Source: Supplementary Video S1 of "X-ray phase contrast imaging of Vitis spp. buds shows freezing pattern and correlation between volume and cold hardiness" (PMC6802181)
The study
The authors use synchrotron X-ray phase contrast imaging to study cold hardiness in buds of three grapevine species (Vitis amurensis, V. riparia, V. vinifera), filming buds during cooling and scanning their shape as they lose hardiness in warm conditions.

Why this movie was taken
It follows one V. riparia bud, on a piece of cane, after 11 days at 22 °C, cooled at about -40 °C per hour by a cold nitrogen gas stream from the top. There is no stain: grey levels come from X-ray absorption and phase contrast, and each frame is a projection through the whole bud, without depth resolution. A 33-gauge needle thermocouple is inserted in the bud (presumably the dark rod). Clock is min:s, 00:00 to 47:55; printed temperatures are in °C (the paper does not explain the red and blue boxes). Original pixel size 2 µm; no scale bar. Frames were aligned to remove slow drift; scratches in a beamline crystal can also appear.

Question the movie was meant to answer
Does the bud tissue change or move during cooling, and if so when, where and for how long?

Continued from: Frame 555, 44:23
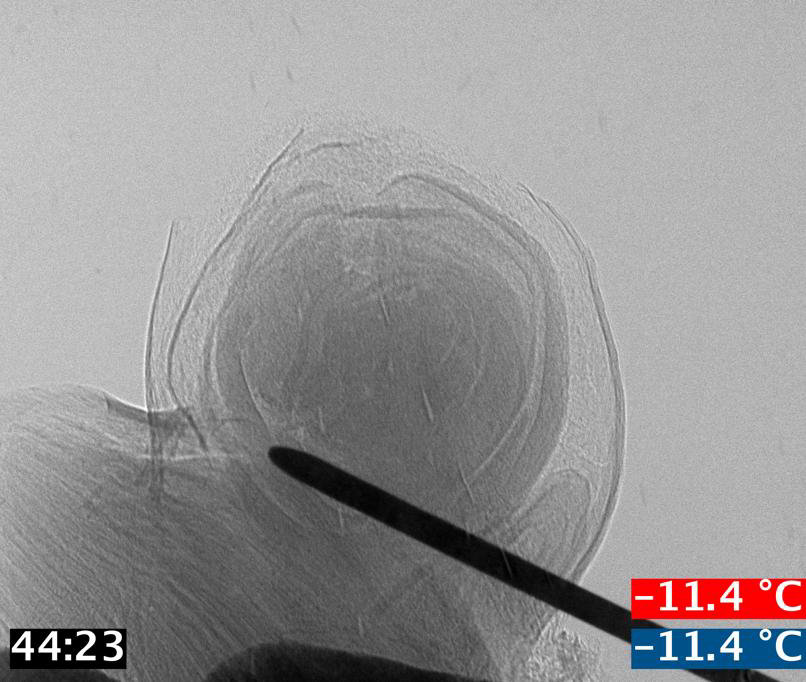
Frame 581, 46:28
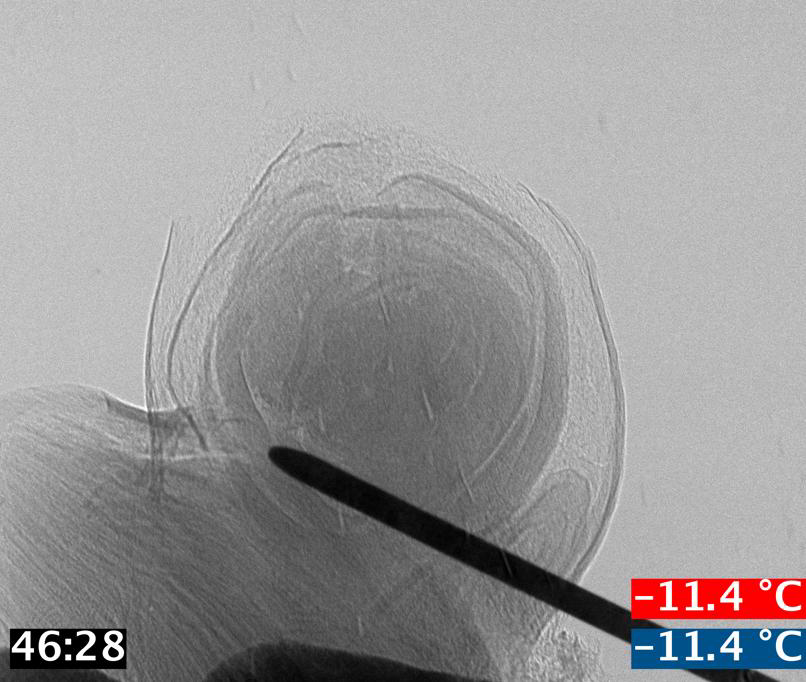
The frozen bud does not change. Both readings stay at -11.4 °C for just over two minutes, and the primary bud's bulge and folded tip layers, the secondary bud, the outer scales and the hairy gap all hold their positions to within about 1 µm.

This still interval strengthens the view that the bud's response came in one short episode: a burst of freezing at about -9.4 °C with swelling that began at the same moment and was over within about four minutes. The bulge has not relaxed, as expected if ice still occupies the spaces it opened or the displaced layers are now stiff, though neither is seen directly.

Stillness does not show that all the water is frozen. In other grape buds, primordium cells can stay supercooled after outside water freezes; a second heat burst on deeper cooling would reveal them, but this hold does not test that.

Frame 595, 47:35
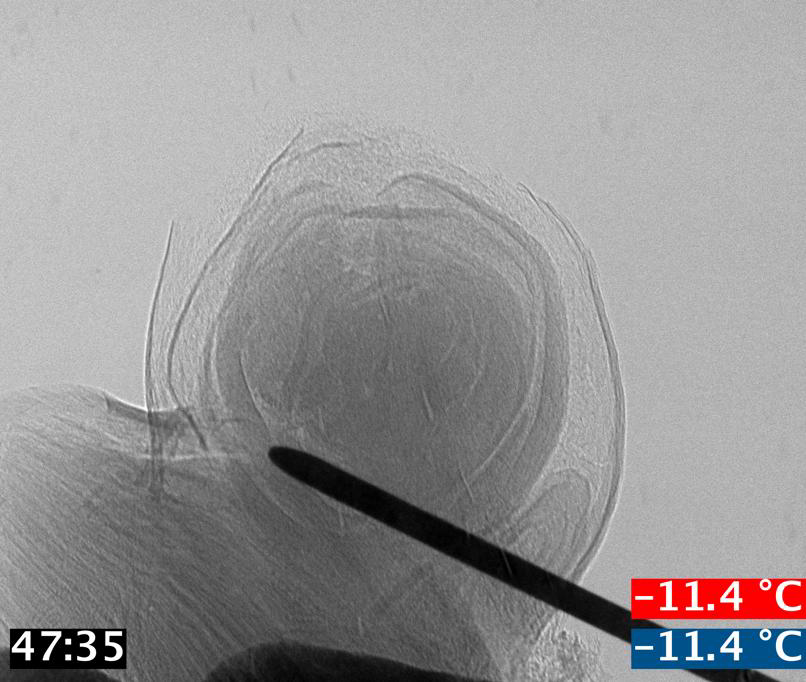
The frozen bud remains at rest as the recording nears its end. Both readings stay at -11.4 °C for another 67 seconds, and the primary bud's bulge, the secondary bud, the outer scales and the hairy gap keep their positions. With no added cooling to strengthen the pull of ice on cell water, little drives further movement.

The secondary bud is no exception: its inner leaf-like layers vary in clarity from frame to frame, but neither their contrast nor their position changes beyond that flicker. There is therefore no evidence here of slow water loss or ice growth between its layers.

Overall, chilling and apparent supercooling brought only a very slow settling toward the cane. Rapid displacement came with freezing at about -9.4 °C and ended within minutes, without visible recovery during the hold. Whether the primordia's cells are dehydrated, still supercooled or killed by internal ice remains unknown.

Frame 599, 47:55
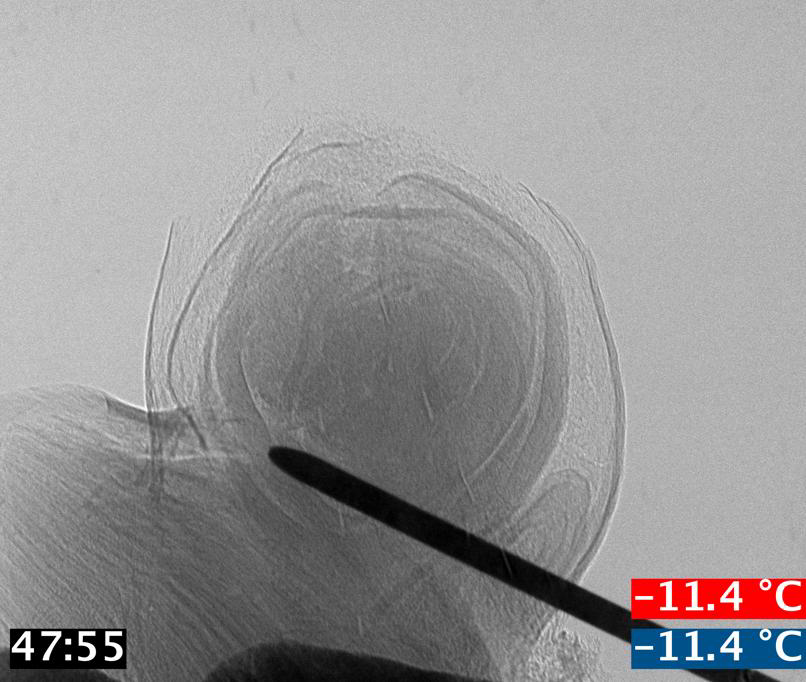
The frozen bud ends the recording at rest: both readings stay at -11.4 °C for the final 20 seconds, and the primary bud's bulge, the secondary bud, the outer scales and the hairy gap hold their positions. Small differences in the clarity of the secondary bud's inner layers are frame-to-frame flicker.

The movie therefore answers its question for this bud. Apart from slow settling of some 20 µm during cooling, the tissue moved when freezing released heat at about -9.4 °C: the primary bud swelled toward its tip and both flanks by about 2 percent, the secondary bud was displaced outward, one outer scale bent inward and the opposite one splayed out. This took about three to four minutes and has lasted ever since. The lasting swelling fits ice remaining in place in or between the primary bud's layers, though ice itself is not resolved. Only deeper cooling or thawing could show whether any primordium cells remain supercooled or alive.

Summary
This deacclimated *V. riparia* bud holds a preformed shoot inside scales and hairs. In other dormant grape buds, water in and around the primordia can stay liquid far below its melting point until ice forms or spreads in. Here the bud cools from 9.4 °C (00:00) through 0.1 °C (14:06) to -9.4 °C (28:36) at 0.66 °C per minute, probably supercooled at the end, with only a very slow settling of the primary bud toward the cane, roughly 20 µm in all. It then freezes: within one five-second frame the needle reading leaps to -5.5 °C, peaking at -4.7 °C at 29:10, and the tissue starts to move at the same moment. Over the next three to four minutes the primary bud swells by about 2 percent toward its tip and both flanks, and the scale beside the probable secondary bud bends inward. The bud rests near -11.4 °C from about 40:13 to 47:55, keeping its bulge. Ice itself is not resolved. The burst could be freezing outside cells, lethal freezing inside them, or both; *V. riparia* is known to lose hardiness fast in warmth (PMC8116538), so lethal freezing at this temperature is plausible.

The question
The tissue moves rapidly only when freezing begins. When: movement starts at 28:36, one frame before the printed temperature jumps, which is simultaneous within the sampling. Where: the tip, the flank facing the secondary bud and the outer scale there move first; the cane-side flank follows about 40 seconds later. By 33:00 the tip has advanced roughly 60-70 µm, the flanks about 40 and 20 µm, and the nearby scale's upper part has bent in by about 50 µm, while the cane surface has shifted only several micrometres. How long: half the displacement is done in about a minute, nine-tenths within two to three and a half minutes, and nothing relaxes during the hold. Depth and the ice's location remain unresolved by these projections, and the order of movement only hints at a direction of spread.

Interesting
First, swelling begins with the heat but outlasts its peak, continuing at a fairly steady pace while the reading falls. Ice may keep growing after the first burst as heat drains away. The simultaneous start is well supported; the exact relation to heat is less so, because the printed temperatures form straight segments and may be interpolated. Raw thermocouple records with faster imaging would test it.

Second, the size of the swelling is informative. About 2 percent in length and width, if matched in depth, means about 6 percent in volume, near what wet tissue would gain if most of its water froze in place. Withdrawal of water to ice elsewhere, as in extraorgan freezing (PMC6521125), should shrink primordia instead. Ice opening gaps between layers is an alternative, so confidence is moderate. Tomography before and after freezing, with a fixed reference object, could distinguish them.

Third, the free scale on the cane side splays outward by about 40 µm while the opposite scale moves inward. Pushing from the core, freezing within the scales or slight bud tilt (about half a degree) could explain this; the shifts are clear, the cause is not. Filming from two angles, with a dry-gas control held above freezing, would help and would also show whether drying causes the slow settling before freezing.

